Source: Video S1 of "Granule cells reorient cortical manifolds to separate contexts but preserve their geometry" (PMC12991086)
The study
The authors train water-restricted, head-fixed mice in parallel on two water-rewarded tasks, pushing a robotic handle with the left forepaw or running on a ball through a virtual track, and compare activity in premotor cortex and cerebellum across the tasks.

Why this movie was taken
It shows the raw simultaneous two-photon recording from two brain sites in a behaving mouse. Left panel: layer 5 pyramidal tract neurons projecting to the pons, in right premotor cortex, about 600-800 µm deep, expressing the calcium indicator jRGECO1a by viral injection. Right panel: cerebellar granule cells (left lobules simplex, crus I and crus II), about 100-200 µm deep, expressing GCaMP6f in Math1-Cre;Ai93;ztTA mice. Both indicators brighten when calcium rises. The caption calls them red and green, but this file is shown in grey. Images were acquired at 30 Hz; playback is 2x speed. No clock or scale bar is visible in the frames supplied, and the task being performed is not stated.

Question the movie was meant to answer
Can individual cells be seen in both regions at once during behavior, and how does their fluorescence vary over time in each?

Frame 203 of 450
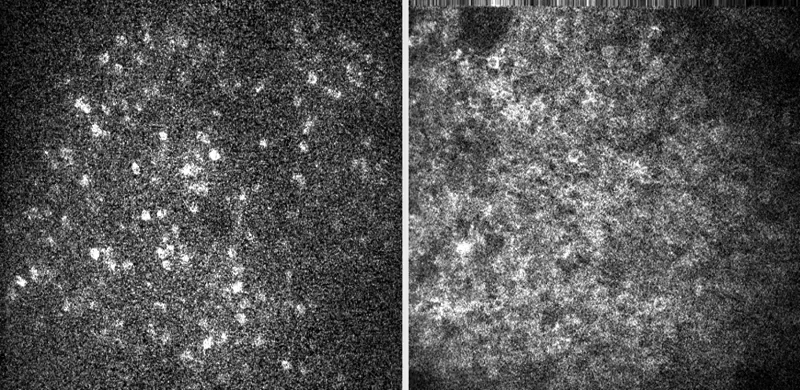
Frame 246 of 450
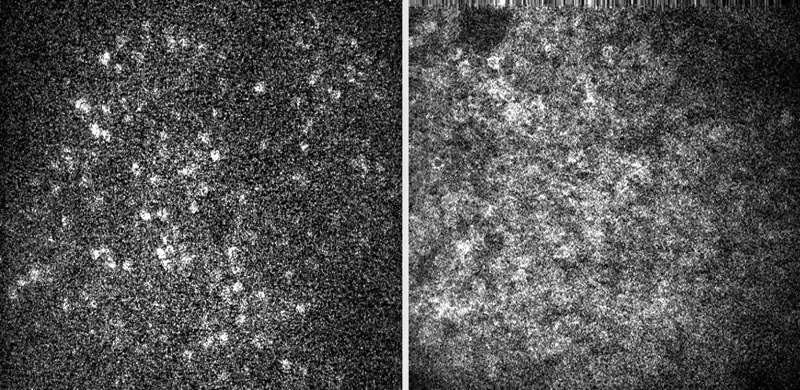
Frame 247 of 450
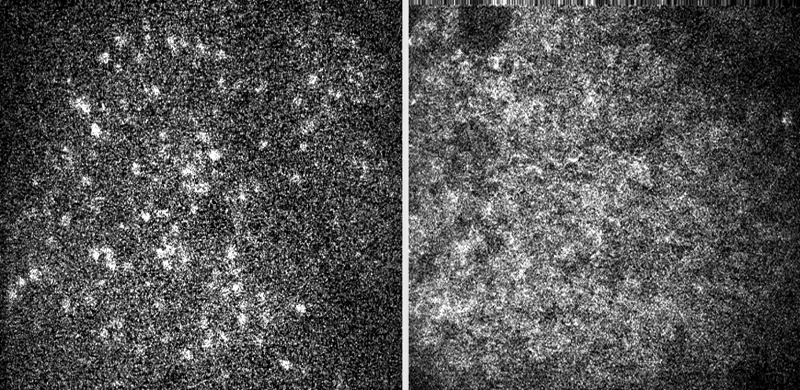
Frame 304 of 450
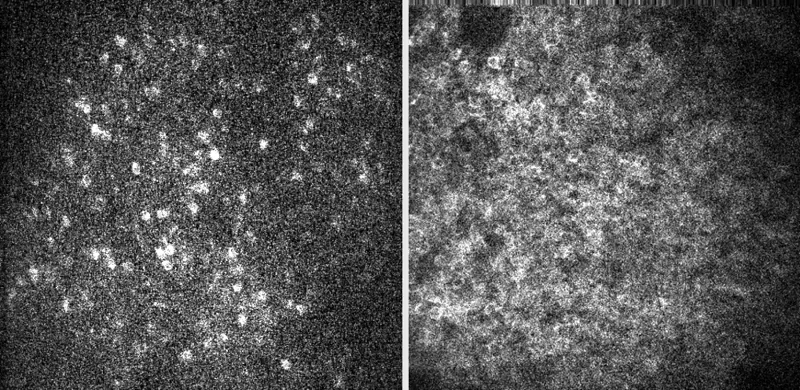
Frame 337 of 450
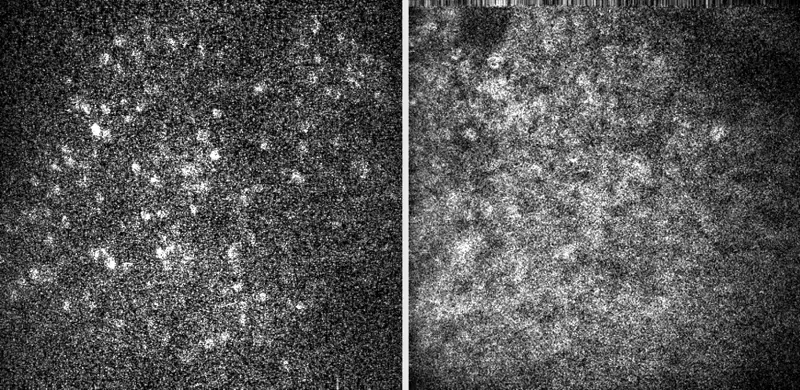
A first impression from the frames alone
One event is atypical in cortex and cerebellum together. Seen: near 293 many cortical cells rise, but the bright cell in the upper part of the central group, conspicuous at 24, 115-116, 203-206 and 385, stays weak at 296 and 304. The cluster below it is already bright at 296, whereas it is weaker at 116 and 385 and stronger only at 129 and 398. In the granule layer the row and ring-like soma active before other events are quiet at 231-244 (the true lead-up, since 247-278 repeats 215-246), and the sheet does not dim. Inference: the behaviour may have differed, for example a missed, unrewarded or movement-free event, and granule dimming may need a preceding build-up. That both sites deviate on one trial could be more informative than their average.

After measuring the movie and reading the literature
One trial starts quieter; its reward response is ordinary
In one of five snippets joined into this movie, granule cells and cortex are quieter than in most of the others beforehand, but the response that follows is ordinary, so this looks like normal trial-to-trial variation rather than a special event.

The deciding tests, this trial's behaviour log and many trials of paired recording, are not available, so the cause is untested. What can be tested does not make the event near frame 293 special.

The movie is a montage. Correlation between neighbouring frames falls to zero every 91 frames, and two pairs of windows share repeated frames. The five events sit at window centres. The companion video is built around reward in the same way. With the task's enforced delays, I infer windows of about three seconds either side of reward; this movie carries no reward marker.

Seen in one of five trials: the granule sheet does not dim in the first second after the event, and the named cortical cell stays low. Its change from just before is ordinary, however. The granule row is quiet beforehand, against 2.4-3.4 sd in trials 2, 3 and 5, but trial 1 is also quiet in the part of its lead-up that exists.

Other parts fail. The ring-like soma fired near frames 223-226, between the stills the first reader saw. The lower cluster is brighter in trial 5. Two to six cells that respond in the other four trials skip each trial, and only two skip this one.

The response pattern is ordinary in cortex (leave-one-out 0.42; others 0.30-0.51) and granule cells (0.54; others 0.05-0.56). A missed or movement-free event is therefore unlikely. Omission cannot be excluded; in earlier work granule anticipation outlasts an omitted reward, but here there was little to outlast it.

Some measurements go against my reading. The pre-event pattern is the least typical of the five at both sites. Random windows give a joint p of 0.059, rising to 0.148 once repeated frames and background are removed. Before the event, lone-low granule cells are most numerous on this trial (11; others 2-7). A strict floor does not explain the missing dimming either: trial 3 falls lower, this trial dips later to 94.4, and trial 1 starts at the median yet barely drops. A low starting level is at most a contribution. The link between build-up and dimming is mathematically coupled and rests on five trials.

I viewed every figure of the source paper. Fig 1i-l and the single-trial trajectories show the same kind of variability, and Fig 3v-x shows coupling between the sites. What remains open is whether unusual pre-reward states are shared trial by trial; five partly overlapping trials cannot show it, and the known coupling would predict it. I judge this ordinary variation.

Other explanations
The percentages are judgements and overlap. 1. Short-interval or differently executed trial (about 35%, a sub-case of ordinary variation). For: T3-T4 spacing of 59 frames is the shortest visible. Against: T3, after 65 frames, had a clear lead-up. Behaviour not available.
2. Reward omission (about 10%). For: omissions were used; granule dimming is missing. Against: the cortical rise is on time (70.9 at -1 to 78.5 at +5, a check plot), the pattern matches T3 (0.43, 0.59) and T5 (0.44, 0.35), and 112 of 221 cortical ROIs rise by >0.3 sd (others 98-131). Earlier papers find anticipation persisting after omission; here there was little to persist. Not excluded.
3. Granule dimming truly needs build-up (about 10%). For: largest drops in T2, T3, T5, which had build-up; smallest in T1 and T4. Against: r = -0.89 is mathematically coupled; n = 5.
4. Misaligned or movement-free event (about 5%). Against: same window position for the response.
5. Motion, focus or display artefact (about 3%). Against: shift at most 0.1 px. Sampling of stills does explain the supposedly silent soma.

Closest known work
PMC12991086 (opened; source): nearest. Same recording type, single-trial variability plotted and cortex-granule coupling reported. Left over: whether unusual pre-reward states are shared between the sites on single trials; unproven here.
PMC11343686 (opened in passages): granule reward-anticipation activity ends at reward and is prolonged on omission. Same: pre-reward activity falling at reward. Differs: granule cells with climbing fibres, no cortex.
PMC12889654 (opened in passages): granule ramps end more abruptly after reward than omission, with single-neuron single-trial examples. Differs: mainly dopamine reward, no cortex.
PMC6333792 (not opened; opening of abstract): single-trial variability in mouse frontal cortex and behaviour; no cerebellum.
The search for an earlier shared cortex-cerebellum dynamics study did not return it; not relied on.

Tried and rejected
T4 as outlier in response pattern: rejected at both sites, also after background subtraction. T4 as having unusually many skipping cells: rejected (2/21; others 2-6). T4 as having more lone-outlier cells after the event: rejected. T4 as having an atypical pre-event pattern: not beyond random windows, replacing a looser null. Strict floor for missing dimming: not upheld by T1 and T3. Pre-level against drop regression: rejected as coupled. Cross-site agreement: marginal. Motion, saturation and splices: checked. Not testable: behaviour, reward outcome, replication.

